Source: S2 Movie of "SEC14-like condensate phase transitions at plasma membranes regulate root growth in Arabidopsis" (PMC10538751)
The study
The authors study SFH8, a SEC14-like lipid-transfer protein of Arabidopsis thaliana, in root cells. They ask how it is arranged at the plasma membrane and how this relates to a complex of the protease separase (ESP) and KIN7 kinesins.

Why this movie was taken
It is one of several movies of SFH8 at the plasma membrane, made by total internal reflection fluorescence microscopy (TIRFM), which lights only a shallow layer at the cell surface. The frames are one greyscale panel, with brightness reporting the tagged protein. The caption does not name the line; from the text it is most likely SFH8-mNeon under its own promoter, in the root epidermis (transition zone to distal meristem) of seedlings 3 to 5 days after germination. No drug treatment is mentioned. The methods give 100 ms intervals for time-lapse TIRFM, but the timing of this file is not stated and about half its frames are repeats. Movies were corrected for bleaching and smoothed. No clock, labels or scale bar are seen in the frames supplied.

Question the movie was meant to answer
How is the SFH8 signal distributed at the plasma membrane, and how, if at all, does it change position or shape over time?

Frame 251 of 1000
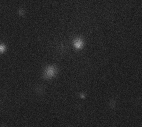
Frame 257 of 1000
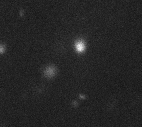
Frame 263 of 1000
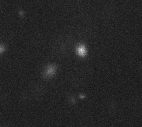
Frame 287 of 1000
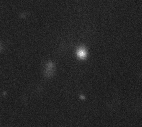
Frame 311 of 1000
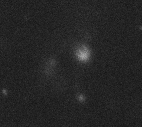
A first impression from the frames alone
One SFH8 assembly goes from a bright mobile round cluster to a thin stationary streak and back to a spot. Seen: the assembly is round and drifting at 257-263, nearly stops by 287, widens at 311-314, is oval at 329 and a slanted streak at 341. It swells at 371-377, is a thin streak at 400-457, then shortens to a spot near the streak's upper end by 499. Earlier measurements put the streak at about a fifth of the peak signal. Inference: this could be a cluster-to-filament conversion linked to settling down and losing most of the detected protein, with the filament as a reversible state. The same sequence could come from a rod or tubule first seen end-on and deeper, then lying flat. The order (stop moving, widen, elongate, thin) is worth testing as a pathway.

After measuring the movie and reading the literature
A bright protein spot becomes a thin streak
In a living plant root cell, one bright spot of the protein SFH8 slows, blurs, becomes a thin faint streak and then shrinks to a spot, but its neighbours blur or sharpen over much of the same period and none of six other streaks repeats the order, so movement in depth or overlap may explain it without a change in the protein's physical state.

What could not be tested comes first: this file has no depth information, membrane marker, KIN7 channel or cleavage reporter, so the cause of the shape change is open. The one test of generality that could be run went against a pathway: 0 of 6 other streaks in the movie show the order stop, widen, elongate, thin with signal loss.

SFH8 sits at the plasma membrane of root cells as clusters or as short filaments, and the source paper argues that separase trims the protein and turns clusters into filaments. The first reader picked one assembly that seems to make this change, and undo it, live.

The sequence itself is in the pixels, in this 1 assembly. A compact body brightens at an almost dark site at 245-257, drifts about 9 pixels by 267 and slows. It broadens at 309-321, becomes oval, and by 345 is a slanted streak with a quarter of its earlier signal. It swells near 377, thins, fades, and loses its lower end at 479-491. Visible length goes from about 6 to 13 pixels and back to 6.5. A hard discontinuity between 499 and 501 means the later spot cannot be counted as the same object.

The conversion reading is weak. Over 301-345 the width follows both tracked neighbours (rho 0.95 and 0.76; 0 of 15 time shifts as good), and over the second swelling it follows the left assembly (0.85; 0 of 21). One blurred line fits that swelling better than a round body on a streak. This suggests shared movement in depth or focus. But the coupling is incomplete: short-term changes agree with only one neighbour in each window, the small spot does not follow it over the whole record, and the left assembly brightens while this one dims. Blur alone also cannot make the short early body. Tilt, replacement of one object by another, or real elongation is still needed.

S4 shows a patch varying between compact and elongated, without this order; S1 and S3 did not show it by eye. The paper reports clusters, filaments, possible intermediates and 'tubulating' cytoplasmic puncta, and calls filaments permanently assembled. What is left as new is one surface object followed through compact, streak and compact shapes.

Observation confirmed for one event; focus, depth and tilt favoured at about 50%, two objects about 30%, true reversible conversion about 10-12%.

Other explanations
B. Two objects at one site, about 30%: the bright round body leaves and a dim filament is left or arrives. For: fourfold signal loss; streak plus round body beats single-body fits at 251, 293-299, 347-353; the fitted round part fades from 2,700 (341) to 1,400 (353); opposite flux trends in neighbouring assemblies. Against: a single ellipse beats it at 263-287 and 305-341 (delta BIC 41-731 in the latter), and a single blurred line at 359-383.
A. True reversible cluster-to-filament conversion in one assembly, about 12%. For: visible length doubles, movement slows first, the paper infers such a transition. Against: neighbours change width in the same interval; streak swells and thins again; 0 of 6 other streaks show the order and 0 of 6 show the sustained large signal loss (three to four of them elongate with more signal, often while moving); no cleavage or KIN7 channel; filaments are described as permanently assembled.
C. Membrane tubule or organelle versus protein polymer: not separable here. S5C Fig of the source shows 'tubulating' SFH8 cytoplasmic puncta.
D. Noise, saturation, repeats, splice or bleaching alone, <5%: lag-1 noise correlation 0.02, one saturated pixel, no cut in the interval. Bleaching or unbinding could explain slow fading at 400-477, not the fall at 311-345.
Remaining few percent: other causes.

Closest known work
PMC10538751 (opened; source) is nearest. Same: SFH8 clusters and filaments by TIRFM; inferred cluster-to-filament transition by separase cleavage; tubulating and splitting cytoplasmic puncta (S5C Fig). Differs: transition comes from regions, mutants and recombinant protein, and filaments are called permanently assembled. Left as new: one time-resolved object at the cell surface whose visible shape goes compact-streak-compact, cause unknown. PMC5401915 (opened, focus-related passages only): TIRF versus variable-angle light at plant cell surfaces; background for depth effects. PMC8433588 and PMC5638882 (abstract openings only, not opened): droplets wetting plant vacuole membranes with nanotube formation; rotating rod-shaped cargo tracked in 5D. Different systems.

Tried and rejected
Order test in six other automatically found streaks: s1 (x87 y92) and s2 (x94 y97) elongate while stepping ~2 px per unique frame, with flux rising; s3 (x52 y75) is already long when first tracked and ends compact; s4 (x48 y65) is slow and diffuse, then sharpens with nearly unchanged flux; s5 (x48 y64, same left assembly) elongates as two bodies separate, flux rising; s6 (x45 y78) elongates while moving. Slow before becoming thin or long: 2 of 6, both in the left assembly, so not independent. Full order with signal loss: 0 of 6. Caveat: s1-s3 and s6 may be neighbouring spots merging or nearest-spot jumps. Splice search: only 499/501. Fixed streak under a round body throughout: not supported at 305-341. Constant-length blurred rod: rejected for 257-313. A check returned no output and was replaced by a check. Width series are three-frame means, so naive p values are optimistic; circular-shift nulls have only 15-21 shifts in the short windows. Pixel size and interval unknown: no speeds or micrometre lengths given.

